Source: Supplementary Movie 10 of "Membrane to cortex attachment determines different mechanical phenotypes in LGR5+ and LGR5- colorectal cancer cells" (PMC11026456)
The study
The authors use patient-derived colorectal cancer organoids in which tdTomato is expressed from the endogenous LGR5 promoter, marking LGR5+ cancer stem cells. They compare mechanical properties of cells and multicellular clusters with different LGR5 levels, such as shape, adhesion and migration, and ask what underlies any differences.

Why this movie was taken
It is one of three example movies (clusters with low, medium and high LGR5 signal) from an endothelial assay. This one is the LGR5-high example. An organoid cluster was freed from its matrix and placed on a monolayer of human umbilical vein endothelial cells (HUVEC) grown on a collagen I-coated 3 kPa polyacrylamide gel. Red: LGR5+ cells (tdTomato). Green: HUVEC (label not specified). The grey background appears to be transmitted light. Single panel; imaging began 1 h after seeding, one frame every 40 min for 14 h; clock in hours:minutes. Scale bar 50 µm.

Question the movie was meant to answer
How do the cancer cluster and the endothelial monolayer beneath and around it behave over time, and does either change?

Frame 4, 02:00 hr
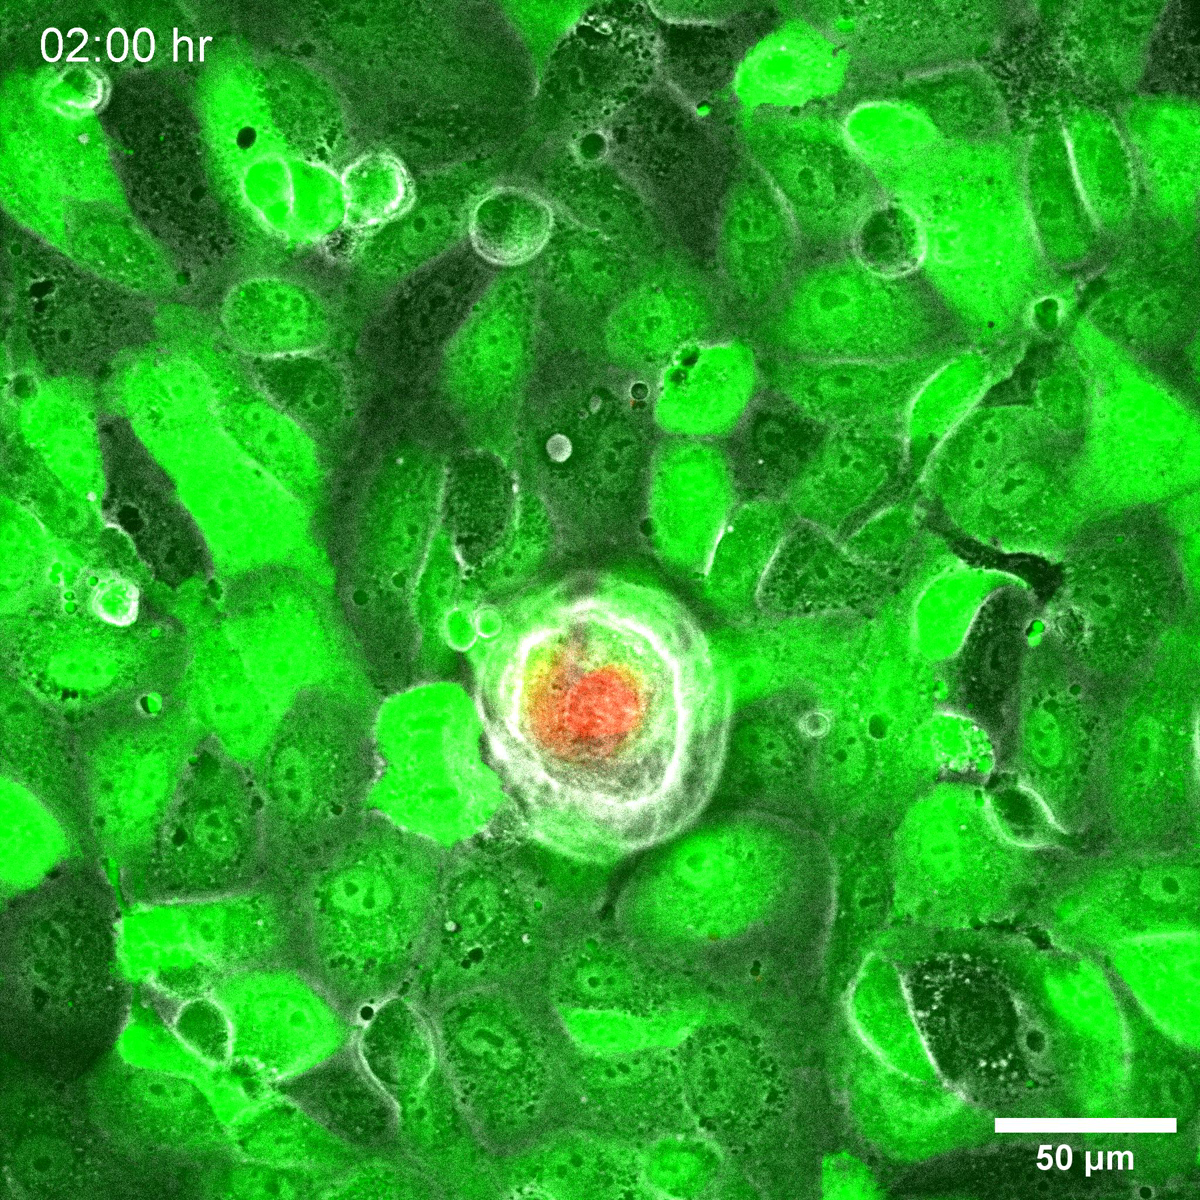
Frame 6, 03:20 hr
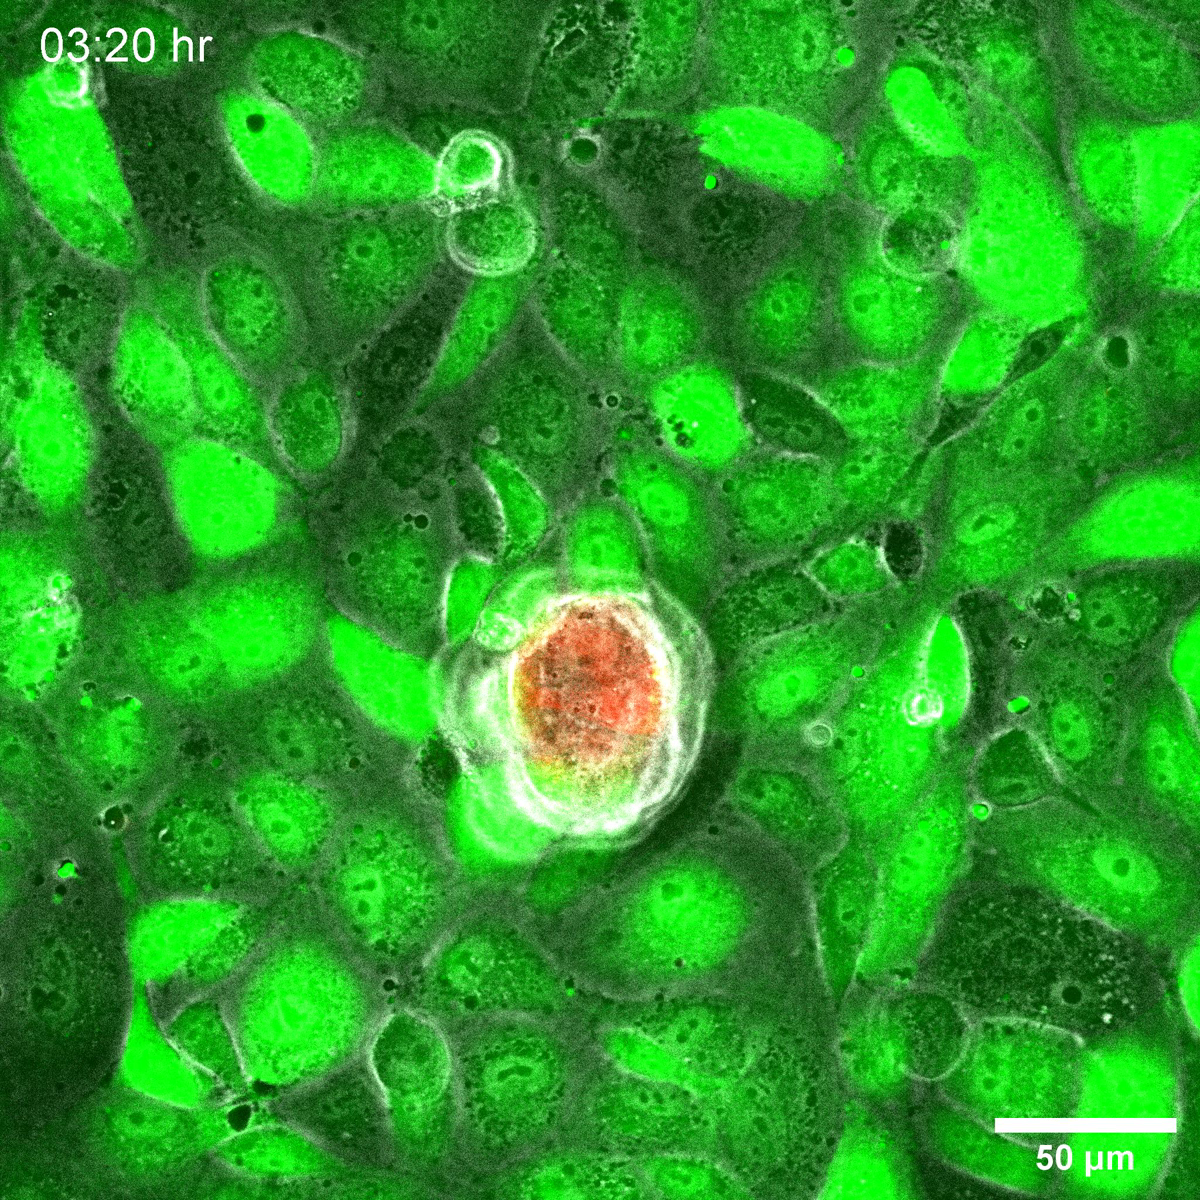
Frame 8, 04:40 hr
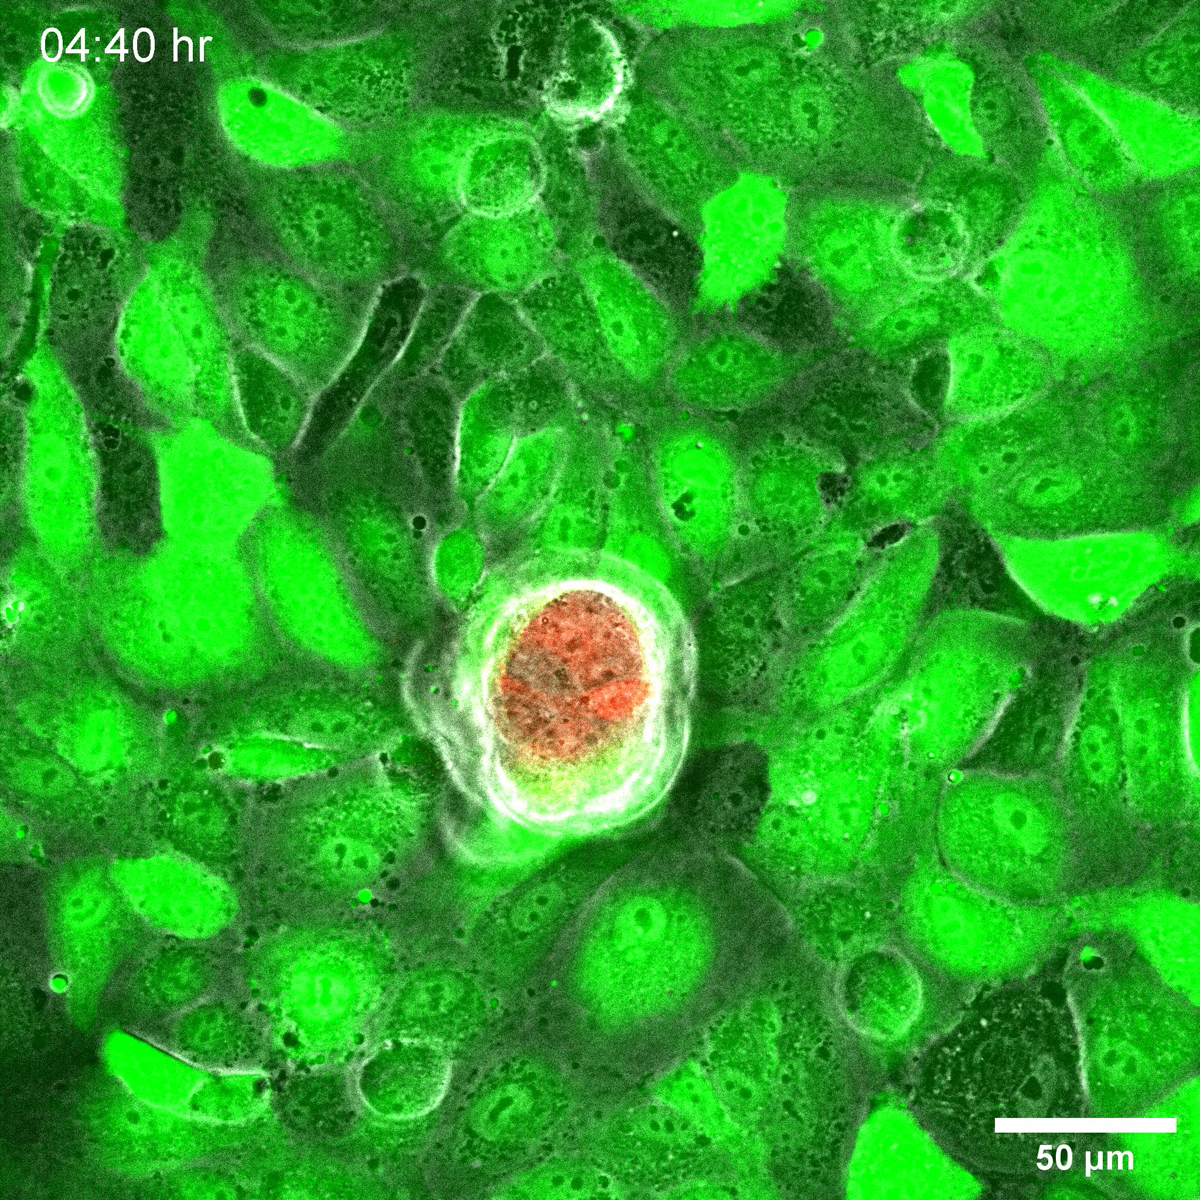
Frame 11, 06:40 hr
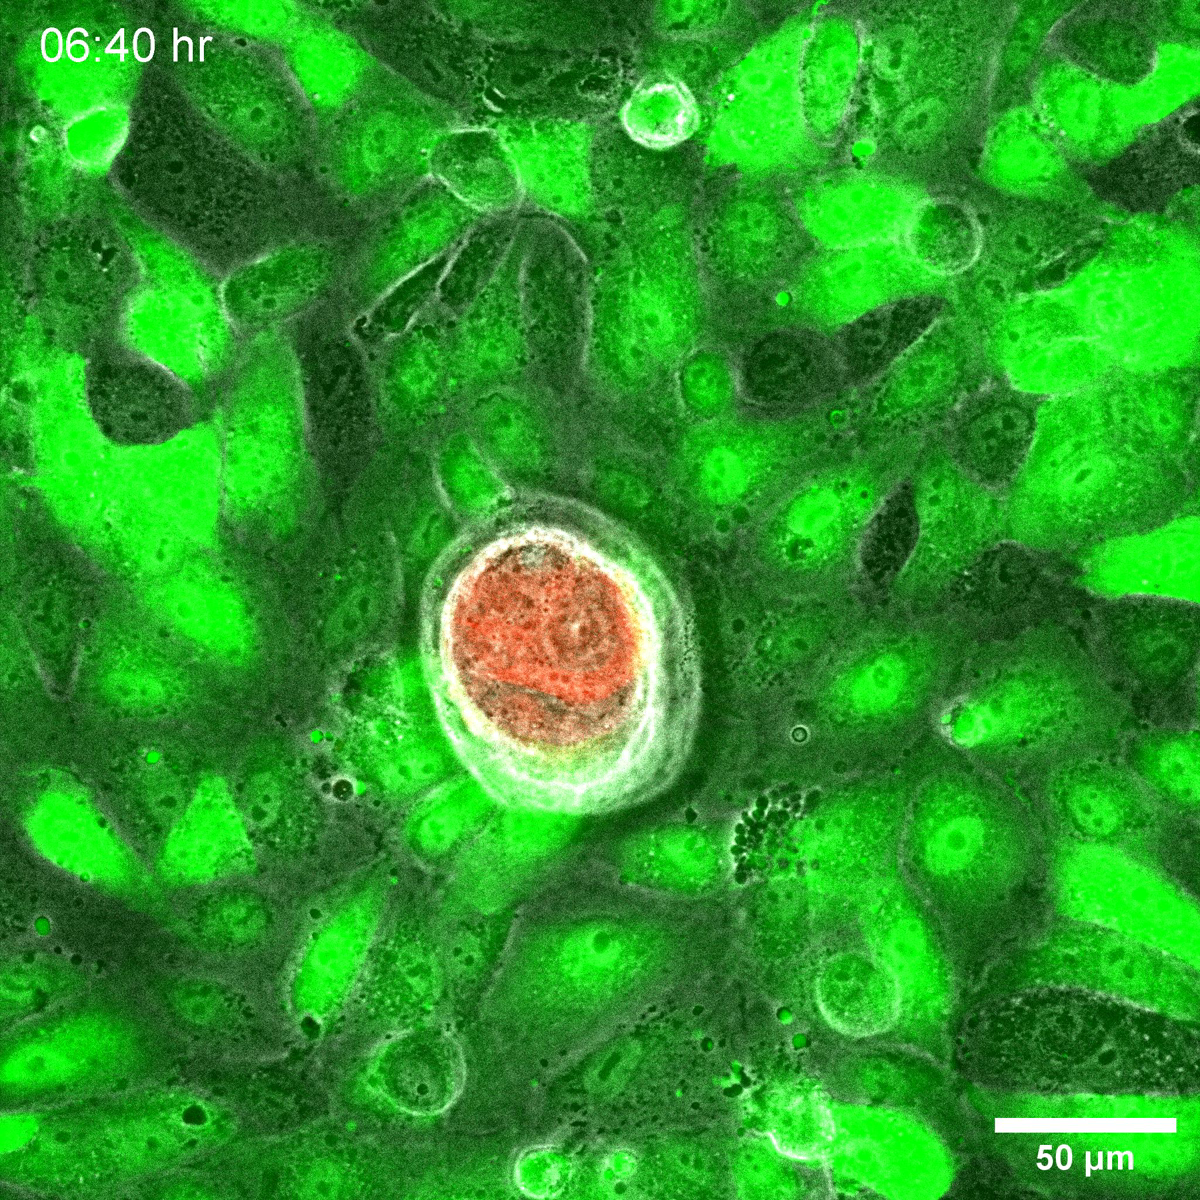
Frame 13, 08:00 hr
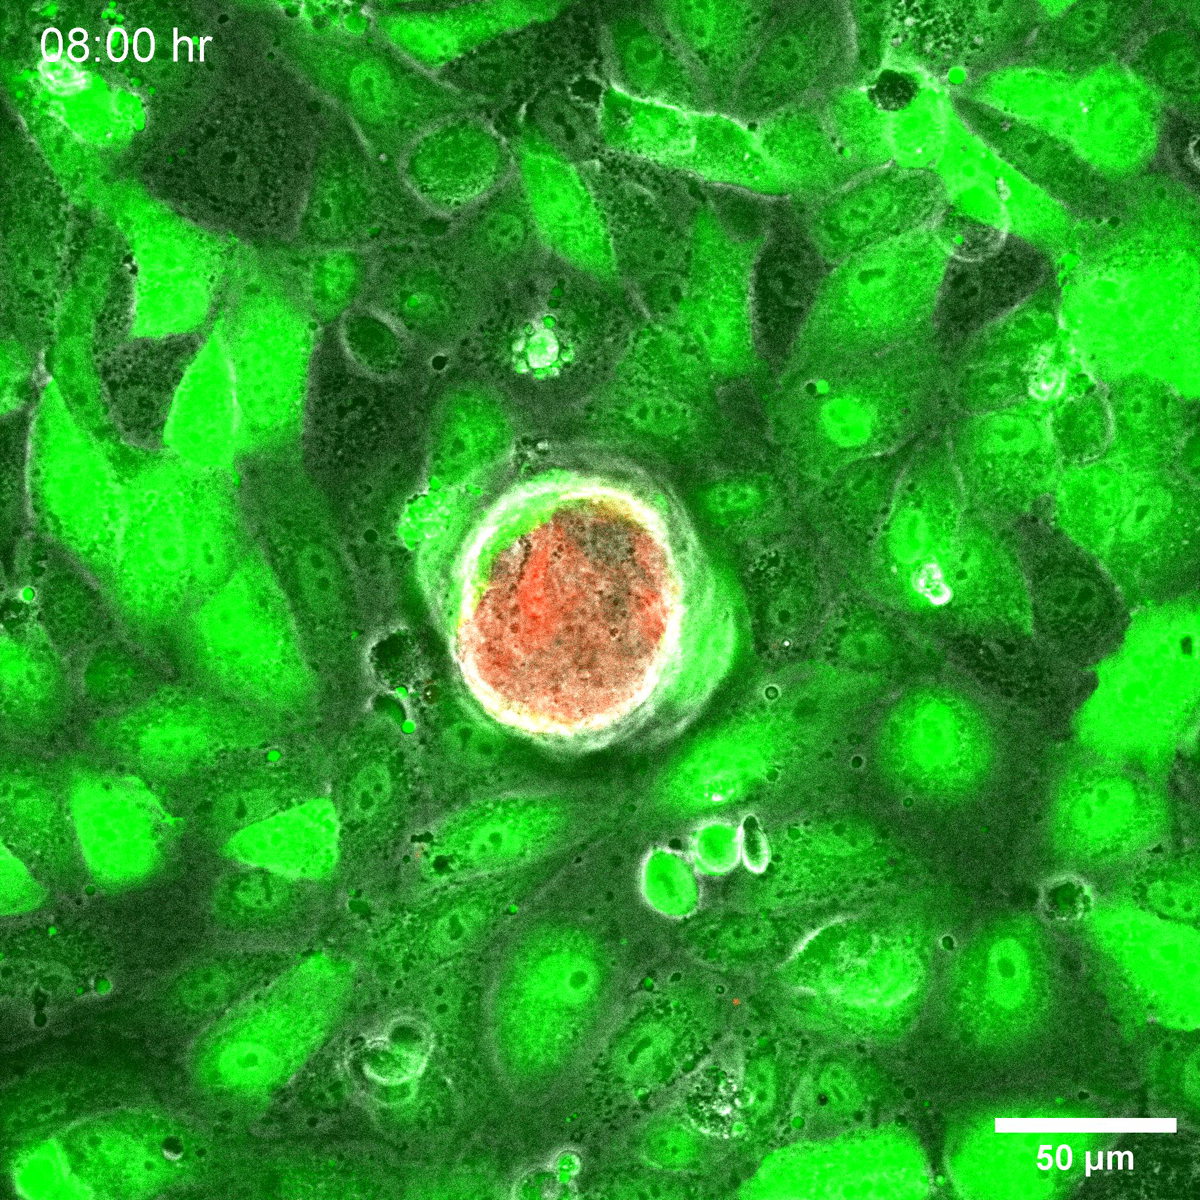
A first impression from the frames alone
The cluster appears to translate while breaching, so its hole moves with it, and it stops once the hole nearly fills the footprint. Seen: by eye, the cluster's centre shifts roughly 30 µm toward the top of the field between about 02:00 and 08:40, then stays nearly fixed to 14:00. A HUVEC below it moves the opposite way and a rounded cell lower in the field barely drifts, which argues against pure stage drift, although some cells above also move upward. From 03:20 to 06:40 the opening is off-centre toward the side of travel, with a labelled crescent on the trailing side. Inference: the front may advance more on the leading side while HUVEC re-cover ground behind, so the breach could be partly reversible. Full insertion would then act as an anchor ending translocation. The notes treat the cluster as spreading in place.

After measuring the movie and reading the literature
Tumour cluster slides toward its one-sided endothelial hole
In one movie, a colorectal cancer cluster moved about 33 µm while opening a hole in a blood-vessel cell layer, but the hole grew mainly on that side with its rear edge nearly fixed, and the net movement ended when the hole covered only about half of the cluster.

A colorectal cancer cluster that lands on endothelium must reach the matrix below. The first reader proposed that this one travels while breaching, carries its hole along by re-covering behind, and stops when the hole nearly fills its footprint.

What speaks against a general rule comes first. If the opening steers the cluster, its offset should predict later motion. It does so in 1 of 2 gap-forming clusters: in Movie 10, 7 of 8 two-step windows point toward the offset, although only the vertical component carries it; in Movie 9, 5 of 5 three-step windows point away. Gel beads, traction and the paper's other clusters are unavailable, so cause is untested.

The travel itself is real. The outline moves 33 µm up the field between 02:00 and 08:40, and both outer edges and the red core go with it. Fixed specks seemed to prove a still stage, but they recur in the sister movies and are optics marks. The usable test is the endothelium: its median vertical displacement sums to +1.9 µm (95% -3.1 to +5.4), while an injected 33 µm drift was recovered as 28 µm.

The hole behaves differently from the proposal. It lies 3-11 µm toward travel in frames 6-12. Its leading edge advances 36 µm by frame 14, while its trailing edge stays nearly fixed and then retreats once by about 5 µm. HUVEC signal does re-cover 319 µm² (13%) at frame 12 to 13, mostly behind, but losses also occur in front and after travel ends. The hole's centre moves mainly because growth is one-sided.

The stopping rule fails. Net travel ends at an opening ratio of 0.54. Step speed is unrelated to the ratio (Spearman 0.12, p=0.62), and steps shorten only modestly. Movie 9's cluster travelled 43 µm without a sustained opening, so travel needs no hole.

My best account for this one cluster is an eccentric foothold that grows one way while the body re-centres over it (about 45%). Passive carriage by endothelium is close behind (about 35%): local flow correlates with cluster steps (0.56), and the 8 HUVEC tracks that survive moved up too, but mean flow near the cluster sums to only 4.5 µm upward.

The source paper's Fig. 4 and Supplementary Fig. 2 give gap frequency, timing and area, and velocity on bare gels, not motion on endothelium. The nearest paper opened, PMC4183660, shows single cancer cells enlarging a void in HUVEC. What remains new is the one-sided growth in a single cluster.

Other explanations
1) Passive carriage by the motile endothelium, with one-sided opening a coincidence. For: HUVEC net motion over frames 4-14 is of similar size (median 28.7 µm, only 8 surviving tracks; those 8 also averaged 26.5 µm upward); local flow correlates with cluster steps; endothelium immediately left moved up about 35 µm; Movie 9's cluster travels with no sustained opening. Against: mean flow within 340 px sums to only -4.5 µm vertically against -33 µm, and +13.1 against -4.1 µm horizontally. About 35%, at least as a contributor.
2) First reader's full version: hole translates by rear re-covering and full insertion stops the cluster. For: HUVEC signal re-enters old hole at frame 12→13 (319 µm², 13%, 239 of it trailing; green-minus-blue 43 before, median 62 after). Against: leading-side loss 306 µm² at 11→12 (partly a thin protrusion in the frame-11 contour), 387 µm² lost at 17→18 after travel, near-fixed rear edge, stop at ratio 0.54. About 10%.
3) Stage drift: rejected, under 3%.
4) Rolling or outline change: cannot be all of it, since both edges and the red core shift; rolling as the mode of motion is not excluded. About 7%.

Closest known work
PMC4183660 (opened, passages read), the nearest: single MDA-MB-231 cells displace endothelial cells and spread onto matrix through a small void that grows into a large hole. Same: enlarging gap by displacing endothelium. Left as new here: in one multicellular cluster, one-sided growth of the opening with a near-fixed rear edge while the body shifts over it.
PMC4266671 (opened, passages read): uveal melanoma cells intercalate at endothelial junctions, flatten, later migrate beneath. Single cells, no hole asymmetry.
PMC12110144 (opened, passages read): endometriosis and ovarian spheroids clear mesothelium; area at 0 and 24 h only.
PMC11026456 (source): cluster migration on collagen by active wetting, and gap size on endothelium, not both together.
PMC8786814, PMC10238207 (not opened, search abstracts only): durotaxis theory of clusters; endothelial and matrix mechanics in transmigration.

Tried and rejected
Fixed-pattern registration: the same pattern is in Movies 8 and 9. First opening segmentation returned no area, redone; green-minus-blue threshold 60 merged dim HUVEC in frames 1-6, so 50 was used, and openings before about frame 5 are unreliable. Ten-step HUVEC chains mostly failed (8 survive, and they moved up, against my reading); the summed medians were used for drift. A clockwise flow around the cluster (21.6 µm summed, frames 4-14) was noticed, not tested. Offset-predicts-motion test: weak yes in Movie 10, no in Movie 9. Movie 10 frames 14-21, three-step windows: 1 of 5 toward the offset. Speed against fill ratio: no relation. A check returned nothing and was rerun as; Movie 9 openings are small and its thresholds less certain.

